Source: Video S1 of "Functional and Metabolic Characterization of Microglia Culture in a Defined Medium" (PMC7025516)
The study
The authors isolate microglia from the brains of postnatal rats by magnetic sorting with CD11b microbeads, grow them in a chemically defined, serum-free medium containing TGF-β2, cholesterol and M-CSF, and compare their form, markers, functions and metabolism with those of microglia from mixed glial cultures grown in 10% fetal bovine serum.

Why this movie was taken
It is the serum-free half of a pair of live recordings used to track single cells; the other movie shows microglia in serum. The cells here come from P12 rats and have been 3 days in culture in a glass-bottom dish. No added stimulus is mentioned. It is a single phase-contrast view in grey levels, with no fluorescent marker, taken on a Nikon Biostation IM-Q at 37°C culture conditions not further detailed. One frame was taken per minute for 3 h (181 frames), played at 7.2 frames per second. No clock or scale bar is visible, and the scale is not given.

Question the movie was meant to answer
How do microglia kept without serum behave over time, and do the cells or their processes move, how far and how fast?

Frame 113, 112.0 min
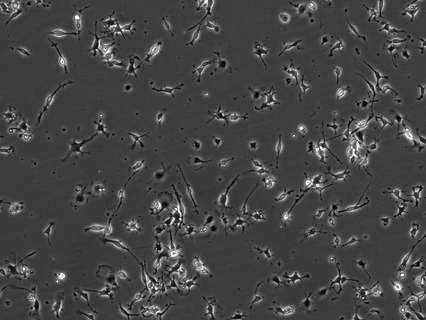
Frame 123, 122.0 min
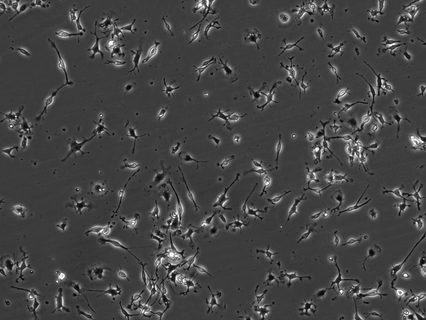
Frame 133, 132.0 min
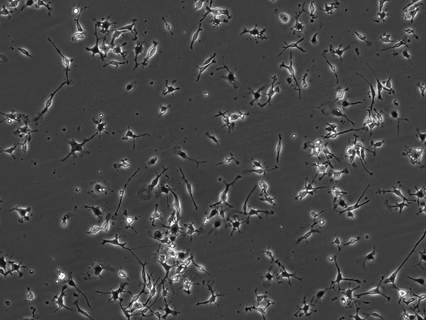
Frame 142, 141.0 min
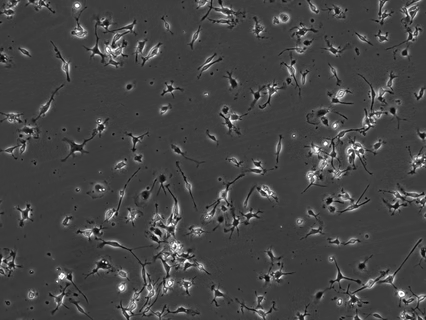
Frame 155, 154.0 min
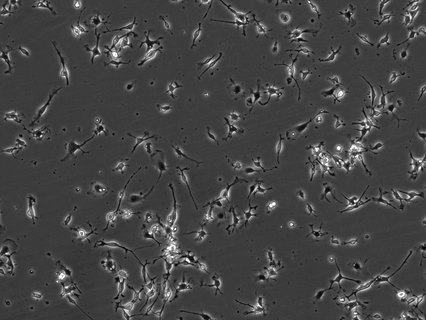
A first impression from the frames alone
A small cell migrates several body widths while staying mostly round and bright. Seen: a small bright round cell can be followed plausibly from below the V-shaped cell at 108 min, past a branched neighbour at 132-138, into the open area at left by 180, about five body widths in all with pauses and reversals. It shows no broad sheet or long arm in the frames supplied. Fixed debris nearby does not move, so stage drift is excluded. Established: leukocytes can migrate in a rounded, bleb-driven amoeboid mode. Inference: some round microglia scored as dying or detached may be migrating with weak adhesion. The notes describe only pieces of this path.

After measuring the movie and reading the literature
Small round brain cell crawls, flickering dark
In a serum-free rat microglia culture, one small round cell with no visible long arms moves about five body widths in 72 minutes, but it is not steadily bright: it flips between bright and dark every several minutes, which argues against simple gliding as a round ball but does not reveal how it moves.

What cannot be tested comes first: the movie has no adhesion, actin, viability or identity signal, and a cell of about 10 px cannot show blebs. "Migrating by blebs with weak adhesion" is therefore untested. "Staying bright" came out against the first reader.

What is seen, in one cell: it can be followed minute by minute from frame 109 to 181, moving 55 px net, about five halo-inclusive widths, with a 13-minute pause and reversals. Of this, 29 px lies in open ground after the last overlap; the earlier part depends on a join at frames 134-137 that looks sound, because the armed and the round cell separate as a no-swap path predicts. Its outline is round in the 43 of 73 frames where it stands alone.

The core turns dark 7-12 times, depending on the rule. Only 3-4 of those onsets are in frames segmented as isolated, so neighbours may contribute to some. Fixed bodies do not flicker. Three of three other compact moving cells examined also swing.

Displacement is larger around dark frames on open ground (p=0.027, 0.057, 0.030 for three windows), but not on the contact leg (p=0.136, 0.10, 0.50), and one of the three other cells goes the other way. The link is suggestive and would not survive a strict correction.

Flow is unlikely but not excluded as a small part: the stage is still, five of six velocity correlations with other moving compact cells are not significant, one is (vy 0.59, p=0.04), and that neighbour's net heading differs.

The serum movie has no such cell on open ground. The detector finds planted copies of this cell there 5 of 5 at two thresholds and 0 of 5 at the third, so the zero counts at two of three settings. Age, isolation method and crowding differ, so serum is not shown to be the cause.

Best explanation: active movement with repeated change between rounded and flatter states, 0.65; steady bleb-driven gliding, 0.15. The paper plots soma speed and tracks (Figure 5) but, in the passages read, not this shape behaviour; Figure 1 leaves identity slightly open. Amoeboid and mode-switching migration is well known in leukocytes and macrophages. What remains new is a modest example in serum-free microglia culture.

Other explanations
1) Steady rounded, bleb-driven amoeboid migration (first reader): 0.15. For: no arms or sheets; some displacement while bright. Against: 7-12 dark episodes; suggestive link of motion with them. Blebs not resolvable.
2) Flow or rolling of a loose body, which could also turn bright or dark by tilting: 0.08. For: vy correlation 0.59 with one neighbour. Against: 5 of 6 correlations not significant, differing headings, 13-min pause. 
3) Two cells joined at 134-137: 0.07. For: real overlap. Against: armed and round cells separate as a no-swap path predicts. Would leave 29 px in open ground.
4) Pulled or pushed by neighbours: possible contributor at 112-125, not in open ground after 138; as sole cause 0.05.
Separate question, identity: another CD11b+ or Iba1-negative cell, about 0.2. Figure 1 shows small Iba1-negative nuclei; text claims over 99% Iba1+. No marker in the movie.

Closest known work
PMC7025516 (opened in passages, source): nearest for material; same movie, soma motility measured as speed and distance. Left over: shape-resolved description of a compact mover.
PMC9869768 (opened in passages, review): nearest for mechanism; leukocytes move amoeboidly, macrophages can switch modes, and 2D migration cycles through protrusion, adhesion and contraction. Left over: an example in serum-free microglia culture, without mechanism.
PMC4768090 (opened in passages): label-free tracking of primary microglia, very motile; no rounding cycle in passages read.
PMC10165398 (opened in passages): interphase rounding after partial de-adhesion; imposed detachment, not spontaneous cycling.
PMC6525981 (opened in passages): microglial motility in mixed glia; no rounded mode in passages read.
PMC10427406: abstract only.

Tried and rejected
Came out against or null: coupling at 4 and 6 min on the whole track (p=0.08, 0.14) and at all windows on the contact leg (p=0.136, 0.10, 0.50); coupling reversed in 1 of 3 other cells; vy correlation with a neighbour 0.59, p=0.04; the claim of 12 episodes, now 7-12; threshold 20 in the serum movie, where planted cells are found 0 of 5. Also rejected: background normalisation of the serum movie, which inflated noise; the debris centroid as a drift gauge, contaminated when the cell enters its box; automatic tracking alone, which fragments the path; conversion to micrometres. Cannot be run here: adhesion imaging, actin, inhibitors, viability dye, marker staining.

